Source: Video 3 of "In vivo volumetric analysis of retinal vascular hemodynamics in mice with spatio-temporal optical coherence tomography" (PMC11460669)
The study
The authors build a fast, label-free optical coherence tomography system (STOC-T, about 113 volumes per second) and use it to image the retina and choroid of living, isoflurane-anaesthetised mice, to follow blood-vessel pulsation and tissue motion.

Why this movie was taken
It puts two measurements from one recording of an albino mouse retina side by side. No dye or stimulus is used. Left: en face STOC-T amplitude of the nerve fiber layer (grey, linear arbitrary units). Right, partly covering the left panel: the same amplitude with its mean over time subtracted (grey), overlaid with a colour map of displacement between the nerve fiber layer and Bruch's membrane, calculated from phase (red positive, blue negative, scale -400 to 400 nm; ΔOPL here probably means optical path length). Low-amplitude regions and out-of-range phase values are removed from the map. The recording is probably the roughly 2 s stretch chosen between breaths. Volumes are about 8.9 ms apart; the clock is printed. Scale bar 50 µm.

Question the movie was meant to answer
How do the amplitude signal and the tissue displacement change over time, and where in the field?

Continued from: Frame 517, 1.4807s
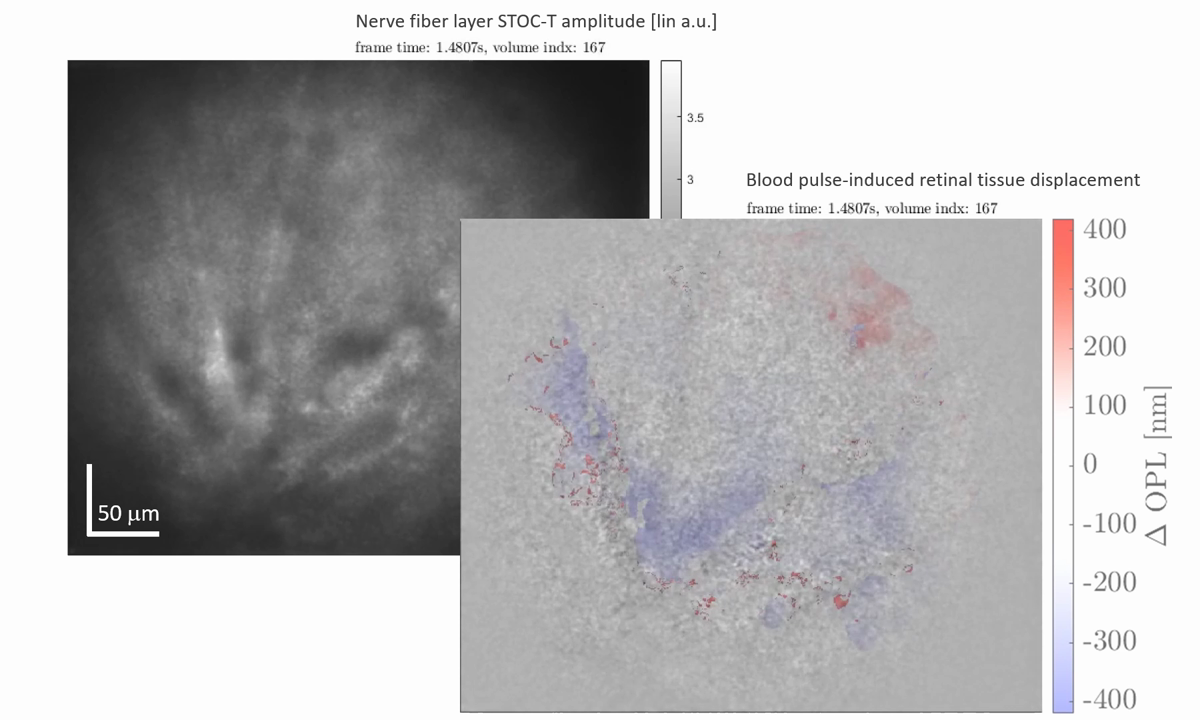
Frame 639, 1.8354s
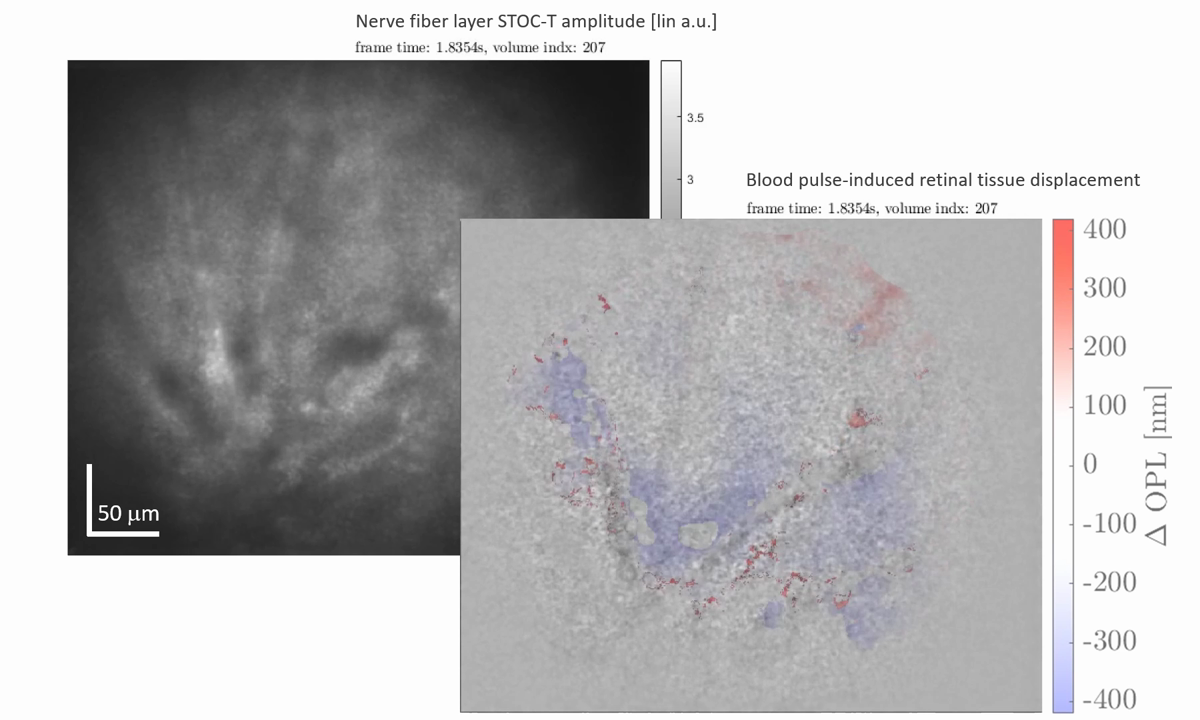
The retina completes two more beats and is close to another trough, with intact anatomy and a similar displacement pattern, so the elastic response persists while its baseline keeps moving. Troughs near 1.485 and 1.667 s, and the one now being reached, keep the roughly 0.18 s spacing, and the positive peaks near 1.552 and 1.729 s are again each lower than the one before. Tissue inside the V's apex goes progressively lower: untinted holes open within the negative area near 1.66 s and again now, as in the deep first beat. The outer patch stays positive, though weaker, so the slow shift is again regionally uneven. Slow choroidal volume change or a breathing-related tilt could cause this; phase drift remains possible.

Within the latest beat, both tracks brighten by 1.685 s while the V's interior is still negative, and outer tissue peaks near 1.73 s. The tracks are clearly dark by 1.79-1.81 s, before this trough, confirming the longer scattering lead during relaxation. The V's interior turns negative again while outer tissue is still positive, which fits a lower local baseline and does not require a separate pulse arrival.

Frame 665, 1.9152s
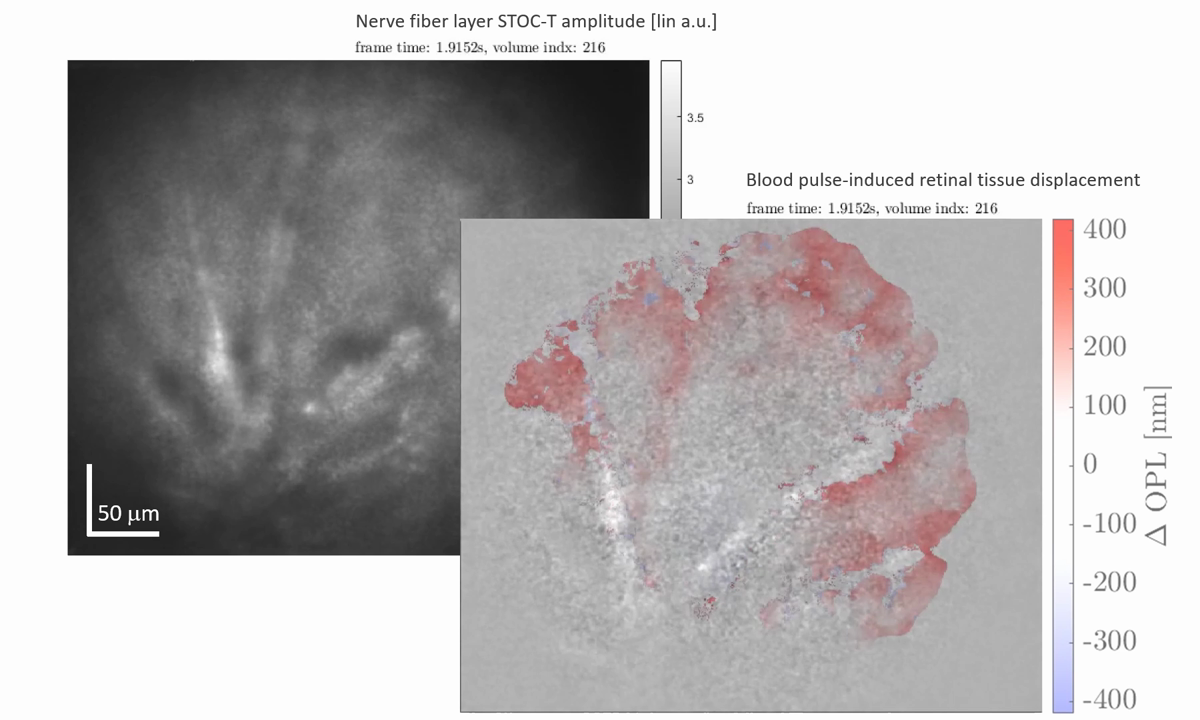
The retina is driven through another pulse upstroke, swinging from a trough near 1.844 s to strong positive displacement in about 55 ms. The holes at the V's apex are widest at that trough and then close through strongly negative tissue, which again supports out-of-range values. The new plateau, about 1.90-1.915 s, keeps the roughly 0.18 s beat.

Scattering leads again: both tracks are already brightening at the trough, pass above their average by 1.862 s, are bright by 1.880 s while the apex is still negative, and have dimmed slightly by 1.915 s though displacement holds. The strip inside the left track fills late, as in earlier beats, probably reflecting slower filling or tissue compliance.

Excursions also differ: the outer left track swings from clearly negative to strongly positive, the apex from very negative only to about zero, and the always-positive outer patch much less. A baseline offset alone cannot explain this, so local stiffness or choroidal filling probably varies too. The amplitude anatomy stays intact.

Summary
Each heartbeat probably sends a pressure wave into the retinal and choroidal vessels, which strain the surrounding tissue; the tissue then recoils elastically. Over 1.9 s, the albino mouse retina passed through roughly ten such cycles at 0.176 s, near 340 per minute. That is slower than the 430-540 per minute usually reported for mice under isoflurane (PMC11004241, PMC13104790), and no ECG was shown.

Displacement between nerve fiber layer and Bruch's membrane first drifted negative (deepest about 0.080 s), crossed zero near 0.106 s and peaked over the field near 0.142 s. Further peaks came near 0.33, 0.51, 0.68, 0.85, 1.02, 1.20, 1.37, 1.55, 1.73 and 1.91 s. In the later beats the field rose within about 60 ms and relaxed over 100-110 ms.

Scattering along two converging tracks, on or beside vessels, alternated around its average in the same rhythm, ahead of displacement in every complete beat. A slow change rode on the pulse: peaks grew until 0.683 s and then declined, while troughs were shallowest near 0.60 s and later deepened inside the V between the tracks. Anatomy did not change lastingly, so the response looks largely elastic.

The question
The movie answers it partly. It shows clearly that both signals repeat with the same period but occupy different places. Scattering changes mainly along narrow tracks, which brighten and dim in place without shifting sideways: below average at 0.0089 s, strongly above at 1.9152 s. Displacement covers wide regions: negative along the outer left track and inside the V at 1.4807 s, strongly positive across the outer field at 1.9152 s, while the V's apex only nears zero. Scattering peaks about 15 ms before displacement and reaches its trough about 31 ms before.

Absolute motion remains uncertain because of wrapping, masking and unknown sign convention; tissue beyond the map's limit loses its tint at the strongest peaks and troughs. Phase alone cannot say which layer moved, and artery and vein are not identified.

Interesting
First, the tissue just inside the left track peaked about one volume (5-10 ms) later than tissue beside the other track. Slower venous or choroidal filling, or local compliance, could explain it. Slow wave travel cannot be dismissed, since published human retinal wave speeds span below 1 to 620 mm/s (PMC10284541). I am fairly sure the lag is real and unsure of its cause. ECG-gated phase maps with angiography and separate layer tracking would test it.

Second, baseline and excursion differed by region: an outer patch was positive at every trough from the third onward while the V's apex became very negative. This could mean uneven choroidal filling or stiffness, but tilt or phase drift remains possible; confidence is low to moderate. Longer recordings with respiration monitoring and altered eye pressure would help.

Third, the source of the scattering change is open. A superficial vessel in the study's Video 2 dims within about 60 ms and recovers over about 105 ms, while the signal beneath it does the reverse, labelled there as a Doppler-broadening artefact of flow. The tracks here brighten and dim almost symmetrically, about 90 ms each way, and they brighten ahead of displacement, so simple signal loss in fast blood does not fit well. A faint third branch beyond the convergence changes in step, which favours a vascular tree, but wall motion through the imaged depth or spilled blood signal could both contribute. Depth-tracked amplitude, vessel diameter and Doppler flow would separate these.

